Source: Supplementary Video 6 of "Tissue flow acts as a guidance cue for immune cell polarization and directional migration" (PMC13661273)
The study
The authors culture tissue from the anterior ventral blood island of Xenopus laevis embryos, the source of embryonic myeloid (EM) cells, the first immune cells of the embryo, and ask what controls the shape and migration of these cells.

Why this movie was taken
In the embryo EM cells move within crowded tissue, so the authors tested physical confinement by itself. Explants from stage-18 embryos were chopped into small pieces to free EM cells from the overlying ectoderm and placed on a 19-kPa polyacrylamide gel crosslinked with fibronectin. Left panel: uncompressed. Right panel: gently compressed under a glass coverslip. EM cells are magenta (label not stated for this movie; elsewhere fluorescent dextran), over a grey image that appears to be transmitted light. Coloured lines with dots, some numbered, appear to be tracks of individual cells. The printed clock runs from 00:00 to 07:00, read as hours:minutes (85 frames, about 5 min apart). Scale bars 100 µm.

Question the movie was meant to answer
Does compression change the shape and movement of free EM cells, and if so how?

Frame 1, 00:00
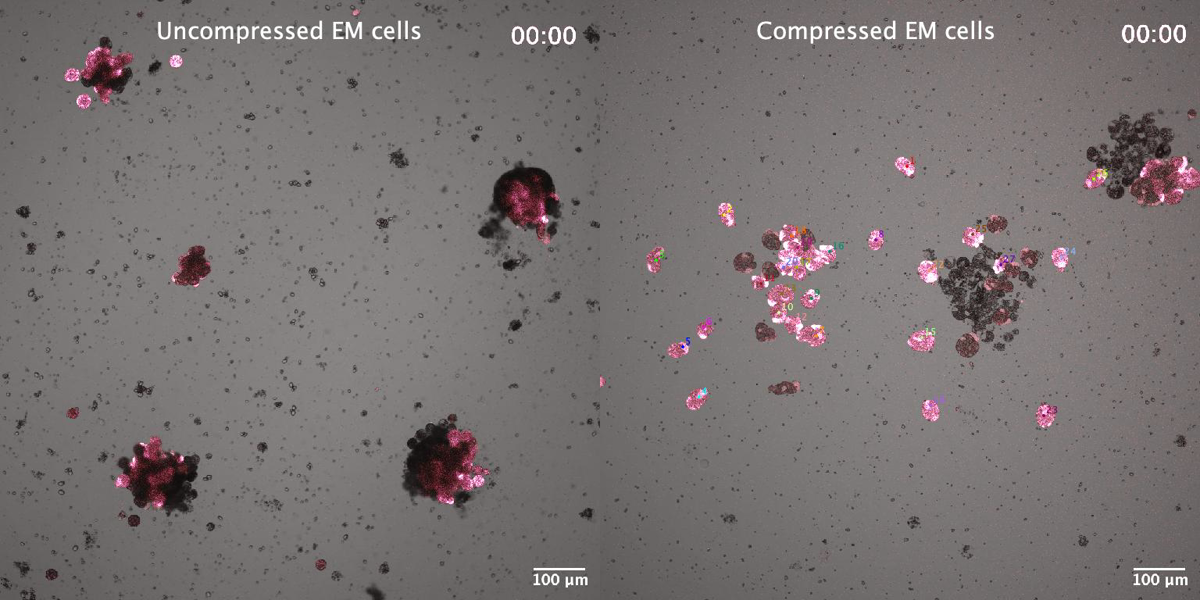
Embryonic myeloid cells are the frog embryo's first immune cells, arising in the anterior ventral blood island and later leaving it to patrol the tissues. They still carry maternal yolk, so each cell is a bag of stiff platelets in fluid cytoplasm, enclosed by an actomyosin cortex. A cell can move by gripping fibronectin through integrins and pushing out actin-rich lamellipodia. In other cell types, confinement can instead favour contractility-driven blebs, which need little adhesion. Here the gel supplies ligand and stiffness to both groups, so the coverslip is the intended difference.

Without compression, most EM cells remain packed in compact, three-dimensional clumps with dark, unlabelled cells, probably yolky or pigmented neighbours, and the few free ones are small and round. Under the coverslip, the explant pieces lie flatter and looser, and many EM cells are already single, oval or irregular. Several have a mottled body, probably yolk-filled, and a bright, smooth cap at one edge, which suggests yolk-poor cytoplasm pushed into a bleb or broad protrusion. That would mean the cells were polarising by the time filming began, though a single frame cannot separate active protrusion from passive flattening, and the starting dispersal may partly reflect how the pieces were chopped and pressed. The tracks have barely begun, so migration is still untested.

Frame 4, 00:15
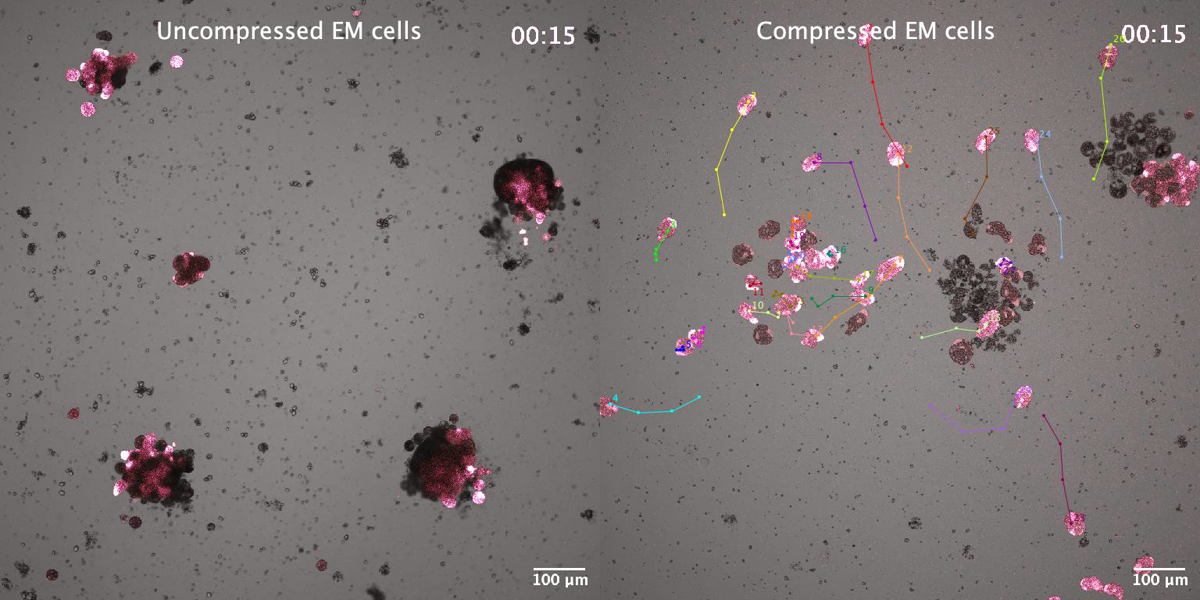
Compressed EM cells are now clearly migrating. Several single cells travel roughly 170–260 µm in 15 minutes, or about 10–17 µm per minute, many times faster than typical fibroblast crawling and in the range of rapid amoeboid cells. They head in different directions and some turn, as cell 8 does, while the surrounding debris stays put, so flow or squeezing from the coverslip cannot explain the movement. Where they can be made out, the smooth, yolk-poor caps sit at the advancing end of the oval cells (22, 25 and 7, for instance), which favours the earlier reading of an active, polarised front over passive flattening. A stable bleb or a broad lamellipodium could both look like this.

Cell 7 elongates as it pulls away from its group, but cells still among neighbours, such as 11, 16 and 27, progress little, probably held by contacts or not yet stably polarised. Most dark, yolky neighbours also shift only slightly, but one that starts alone and spindle-shaped covers about 195 µm, 13 µm per minute. A heavy yolk load therefore does not by itself prevent fast migration.

The uncompressed clumps stay compact, with only small protrusions and rearrangements at their edges, despite the same fibronectin gel.

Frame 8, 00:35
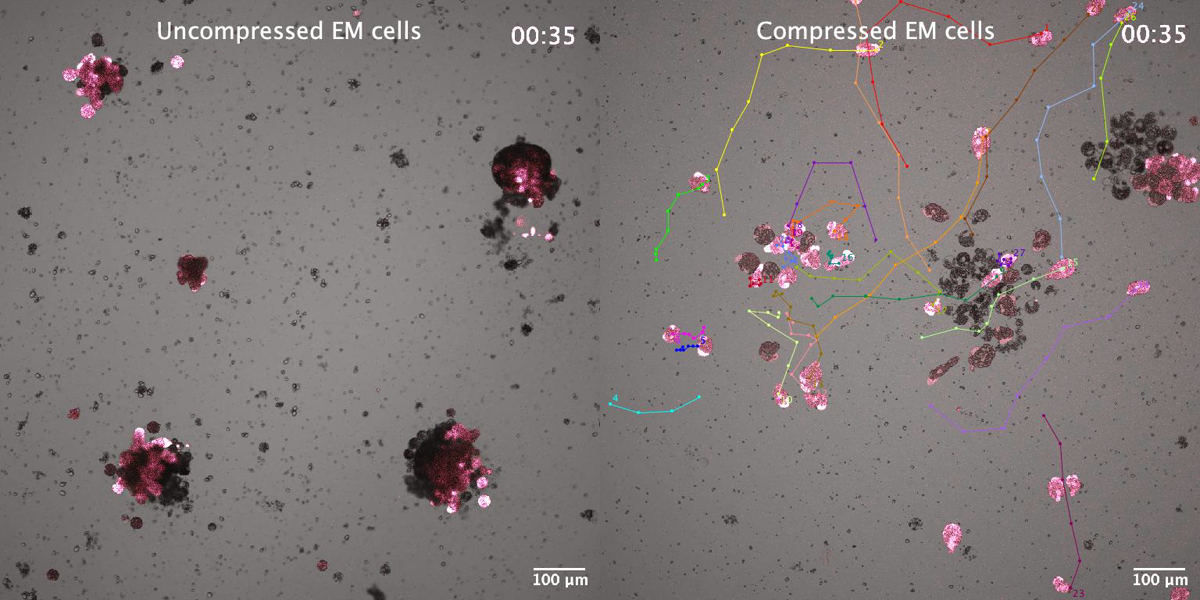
The compressed EM cells sustain their migration and steer while moving, so this is not a brief release after pressing. Cell 7 covers about 300 µm in 20 minutes, still roughly 15 µm per minute, and its pale cap stays toward the advancing end as it curves past the dark cluster, probably because its polarity axis turns without collapsing. Cells 9 and 15 pass through or over the cluster, cell 9 lengthening on the way, so contact with neighbours does not by itself stop a polarised cell. Cell 8 loops back into its starting group and settles.

Cell 18 shows that the running state can also be lost. It leaves the group elongated with a cap in front, covers roughly 210 µm in 20 minutes while slowing at every step, doubles back, and by 00:35 is round and almost stationary. Its return argues against a shared outward cue. Cell 16 extends pale lobes on different sides yet stays put, suggesting protrusion without one dominant front.

Several more weakly labelled, yolky cells now separate from the cluster, one becoming spindle-shaped. Uncompressed clumps still shed no migrating cells, but the round one, with a smooth dark rim, has shifted about 50 µm as a single body.

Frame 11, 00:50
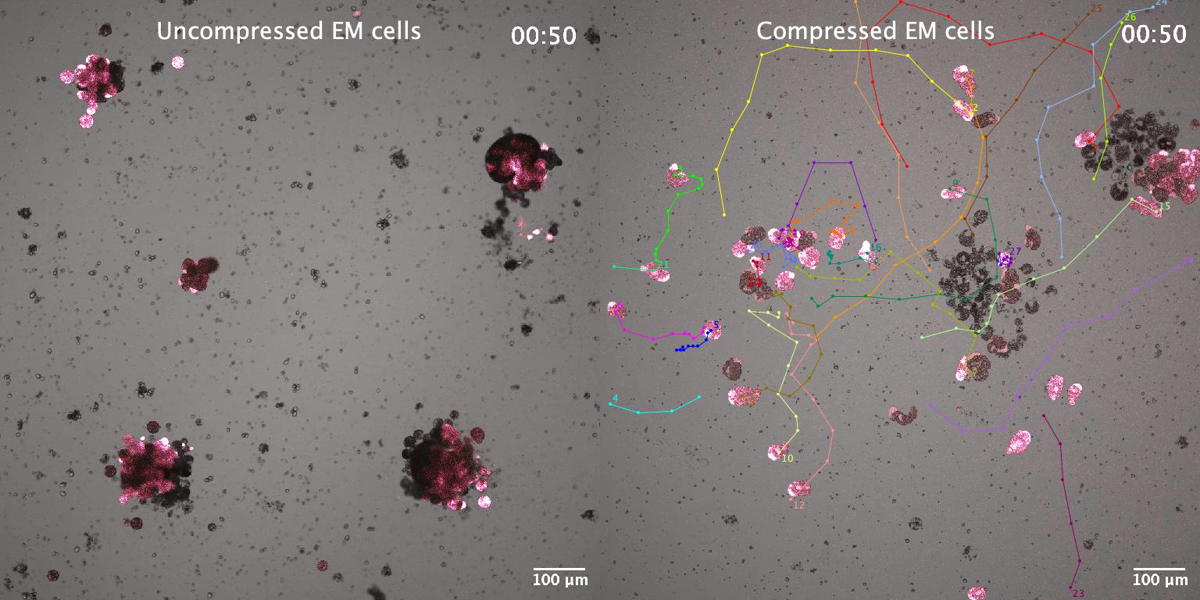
The compressed EM cells keep redirecting themselves without losing speed, so polarity under confinement looks stable enough to drive movement yet easily re-aimed. Cell 12 covers about 200 µm in 15 minutes, and its pale cap swings from its lower end to its side as the path bends. Cells 10, 12 and 13 start close together and then diverge, which might reflect repulsion on contact, but two unnumbered cells travel side by side for about 190 µm, so contact does not always scatter them.

Cell 16 corrects my picture of a cell that stays put: it stretches toward the dark cluster behind a single cap, moves roughly 50 µm, then bends and forms a large cap on another side, probably because a new front outcompetes the old one.

Yolky cells differ widely in speed. One that left the dark cluster by 00:35 covers about 250 µm in 15 minutes, 17 µm per minute and as fast as the pale cells, whereas the spindle-shaped one advances at about half that, paler end leading, before curling. Yolk load alone therefore does not set speed.

Uncompressed clumps do not disperse; the smallest becomes more lobed, so its cells are active.

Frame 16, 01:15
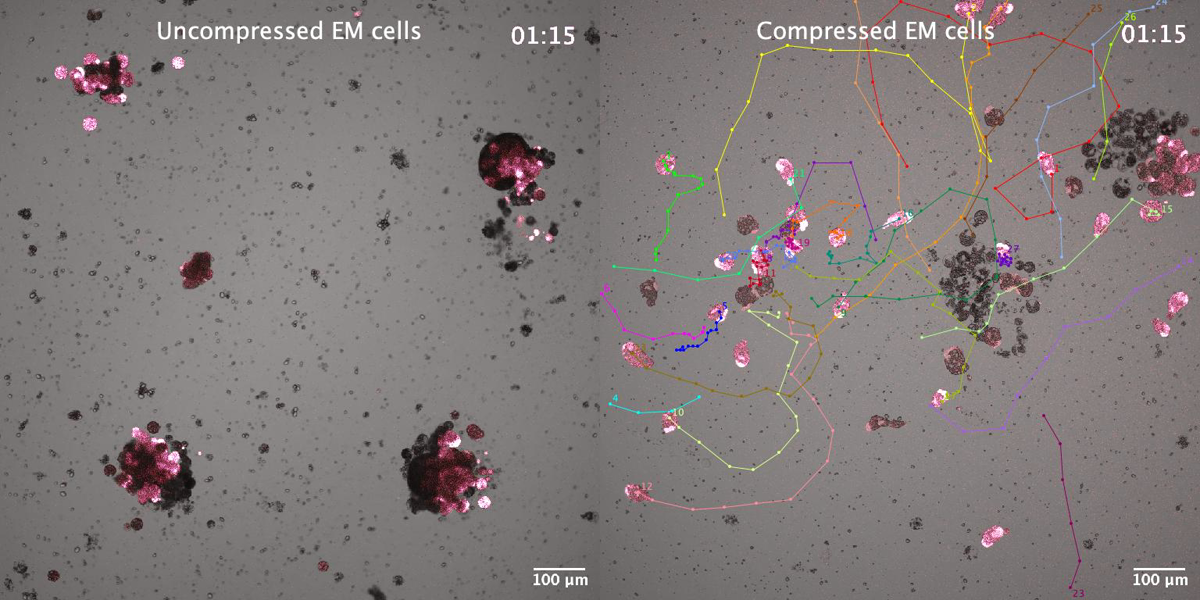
Compressed EM cells now give the clearest sign that contact can re-aim their polarity. Cells 1 and 2 approach head-on, touch at about 01:00, then both turn away: cell 2 backtracks and cell 1 makes a U-turn, covering about 430 µm in 25 minutes (17 µm per minute). This resembles contact inhibition of locomotion, in which touch collapses the contacting front, but one collision could be coincidence. Other contacts differ: cell 9 slides past cell 16, and cell 21 enters the crowded group and emerges on the far side.

Speed seems to depend on keeping one dominant front. Cell 17's cap shifts around its edge while the cell advances little, and the yolky spindle-shaped cell bends and restretches without net progress, with pale ends that perhaps compete. Cell 16 stalls, then elongates and advances about 55 µm in five minutes.

An uncompressed cell lying free beside its clump stays round and still, so freedom from neighbours alone is not enough here. The smallest clump becomes compact again, so its lobing was reversible.

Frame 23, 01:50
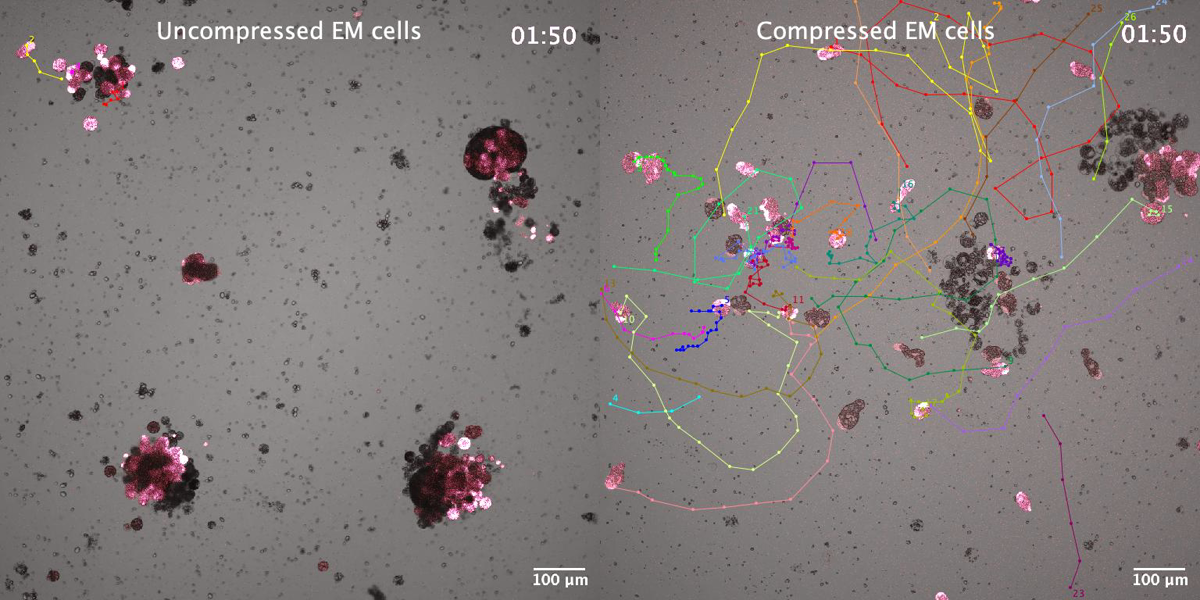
Some uncompressed EM cells can migrate after all. The clump that already had round cells lying free beside it loosens at its edge from about 01:20, and one cell then lengthens, shows pale caps, and travels roughly 100 µm outward in 15–20 minutes, about 9 µm per minute in its fastest step. Fibronectin contact can therefore support polarity and movement without the coverslip. Compression probably makes dispersal earlier, faster or more common, rather than supplying an ability the cells lack. The other clumps stay compact: the smallest only becomes lobed, and the nearby free cells remain round and still.

Compressed cells maintain fast but poorly directed migration. Cell 21 leaves its group, loops around and returns, covering about 550 µm in 35 minutes, so departure does not commit a cell to dispersal. Cell 10 zigzags with its cap usually in front. Cell 11, previously held by its neighbours, moves out of the group. Cell 18, by contrast, has stayed round and in one place since its early run. Another weakly labelled, yolky cell leaves the dark cluster and travels about 200 µm in 20 minutes, again showing that a heavy yolk load does not rule out rapid movement.

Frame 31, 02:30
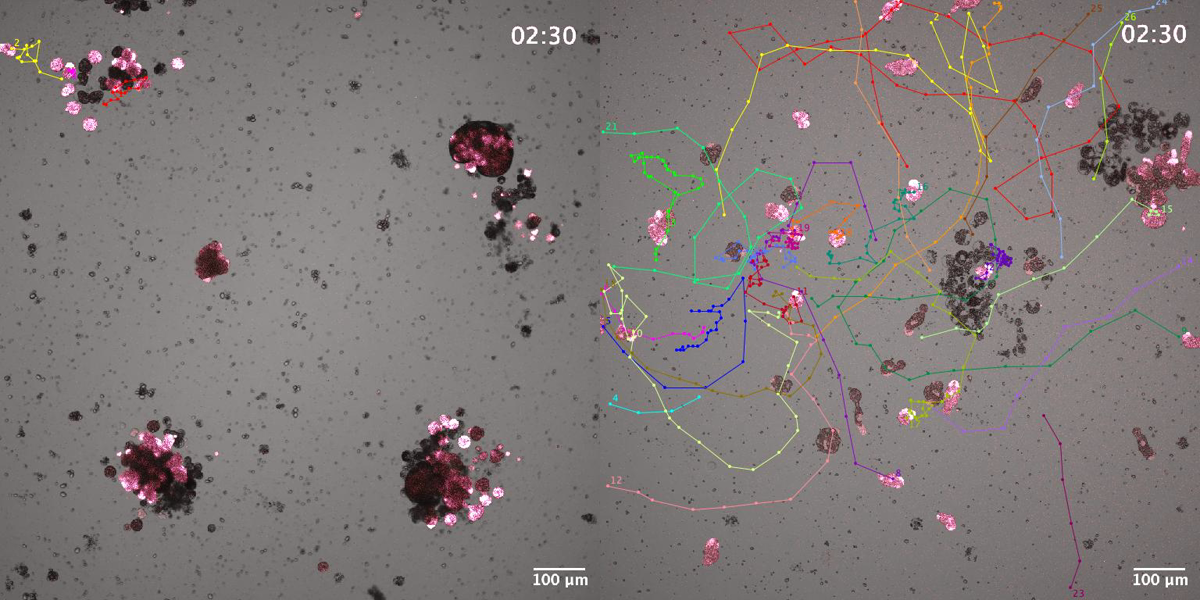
Compressed EM cells can switch abruptly from creeping to fast migration, so confinement seems to permit a motile state that each cell enters and leaves. Cell 5 had covered only about 130 µm net in nearly two hours; from about 02:00 it turns and runs roughly 400 µm in 25 minutes, near 17 µm per minute. Cell 8, settled in its group since about 00:35, restarts at similar speed, and cell 21 leaves again, this time out of view. One dominant front probably takes over in each. Cell 18 shows the opposite outcome: having run in the first half hour, it remains round and fixed throughout this interval. Cell 16 repositions its cap with little travel, so compression alone does not keep a cell running.

Uncompressed cells loosen further but stay mostly round. The partly dispersed clump spreads into separate cells, whose tracked outlier mostly zigzags, and another clump sheds a few cells at its edge. The smallest clump again becomes lobed, then compacts. The round clump stays intact and has now moved about 130 µm as one body, leaving a trail of dark cells behind; whether by traction, rolling or another force is not visible. Movement of a whole clump therefore does not require its cells to separate.

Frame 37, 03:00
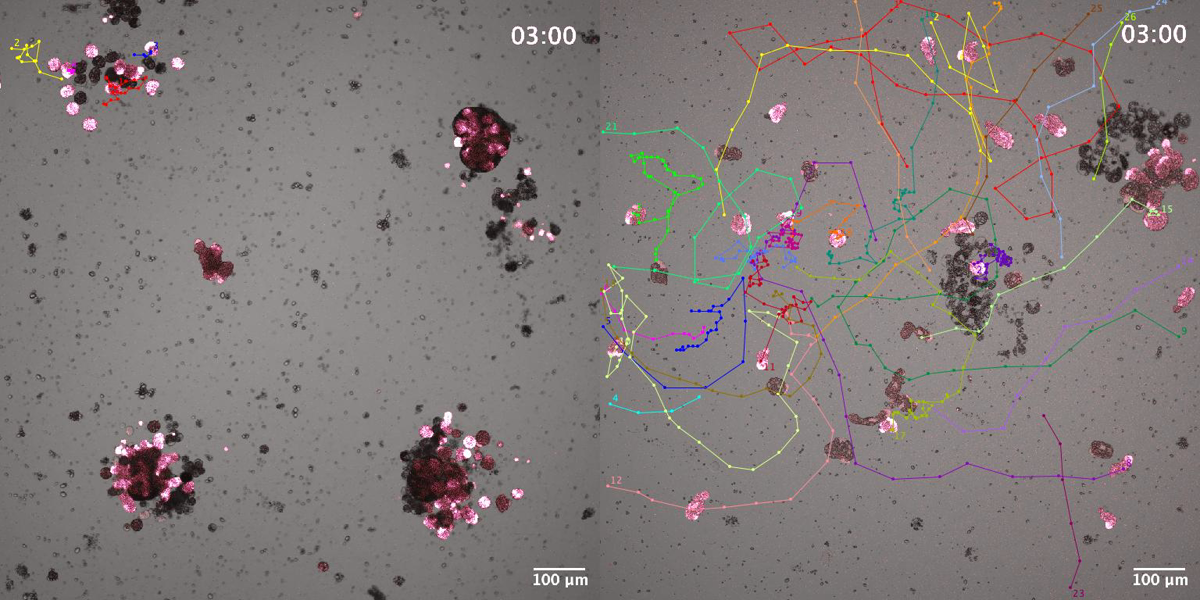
More compressed EM cells switch from stalled to running, and the change in shape is now easier to follow. Cell 16, which had shifted its cap for over two hours with little net travel, elongates by 02:35 with the cap leading and then runs straight for roughly 340 µm at about 17 µm per minute. Cell 11 broadens and reshapes in place until 02:55, then narrows and moves about 85 µm in five minutes, again cap first. Probably one front wins and actomyosin contraction concentrates at the rear, though neither is labelled. Cell 18 stays round, without a dominant front, so an early run does not ensure a later one.

Contact again gives mixed outcomes. Cell 8, if I have its track right, runs alongside another cell from about 02:40 and separates from it only by 03:00. Other cells converge near 02:50 and part within 5–10 minutes.

Uncompressed cells remain mostly round. One clump has dispersed into loosely spaced cells that barely move, the lower clumps loosen slightly at their edges, and the smallest becomes lobed again, without fast runs.

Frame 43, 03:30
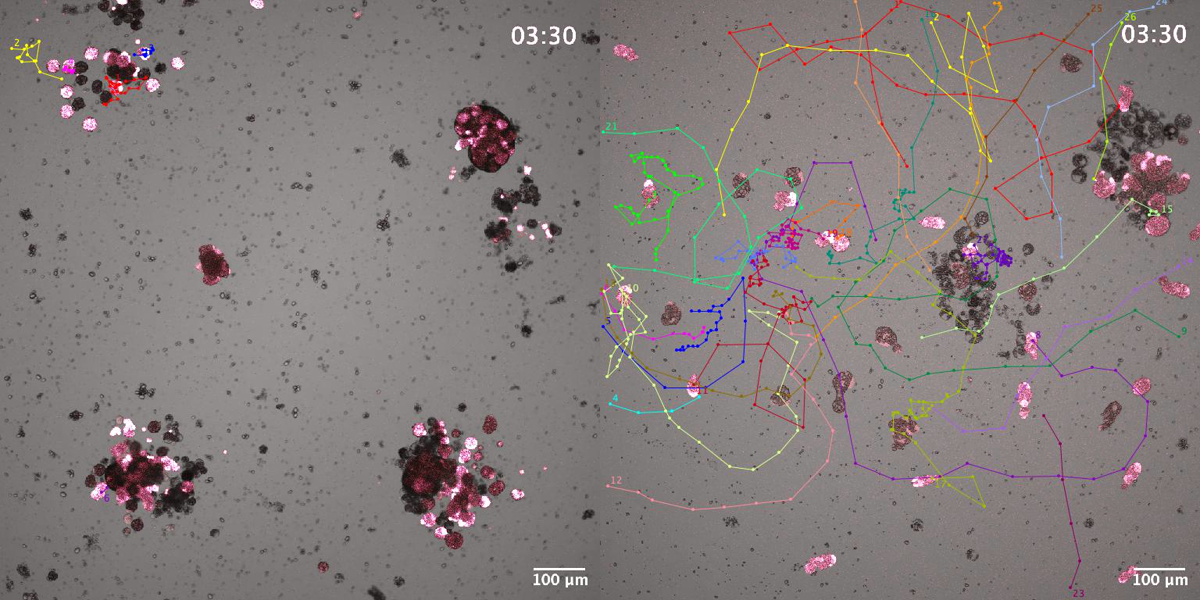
Cell 17 strengthens the view that compressed EM cells carry the machinery for fast movement while stalled. After more than two hours of shifting its cap with little travel, it runs roughly 230 µm by about 03:20, then doubles back. One front probably dominates and then is replaced. Cell 8 reverses differently, bending through a wide arc over about 400 µm without stopping, its cap still ahead, so its polarity axis probably rotates rather than collapses. Cell 11 runs and loops back, again showing no lasting direction.

Encounters can pause as well as scatter cells. Two cells meet near 03:15, move on joined, and part by 03:30, while another reaches the labelled clump and stays. A yolky cell crosses into the dark cluster at only about 5 µm per minute, perhaps slowed by crowding or its yolk load.

Uncompressed clumps rearrange and loosen slightly at their edges; the smallest compacts again, and no fast runs appear.

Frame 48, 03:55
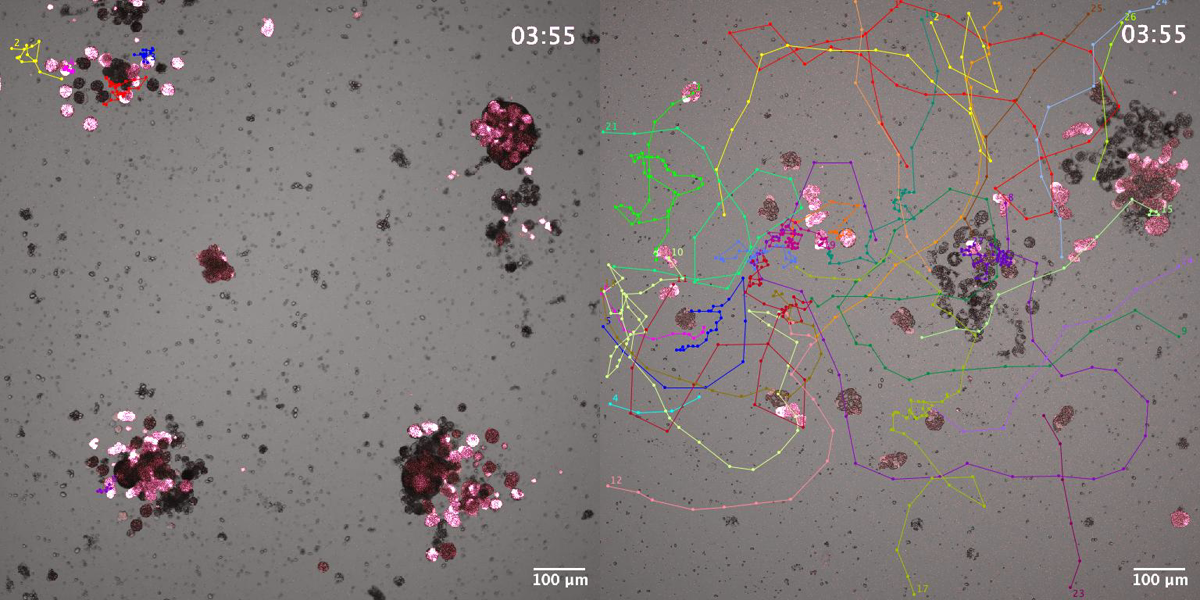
Compressed yolky cells now show that shape change alone does not produce migration. Several repeatedly stretch into dumbbells or long, bent forms with paler ends, then recoil to round or oval within 5–10 minutes, gaining little ground. Opposing protrusions probably pull on the same body, with cortical tension restoring it when one end lets go. Two such cells, pressed together at 03:30, are apart by 03:45; I read this as separation, though division is not excluded.

Paler EM cells convert polarity into travel. A long-meandering cell at the edge of the field runs roughly 200 µm in 25 minutes, while cell 17 reverses again and leaves view. Cell 8 slows sharply beside the dark cluster, then speeds up past it. Another cell reaches that cluster, turns back and joins a labelled group by 03:50, so neighbours can slow, redirect or retain a cell.

Uncompressed cells at clump edges shift slightly but remain mostly round, without comparable runs.

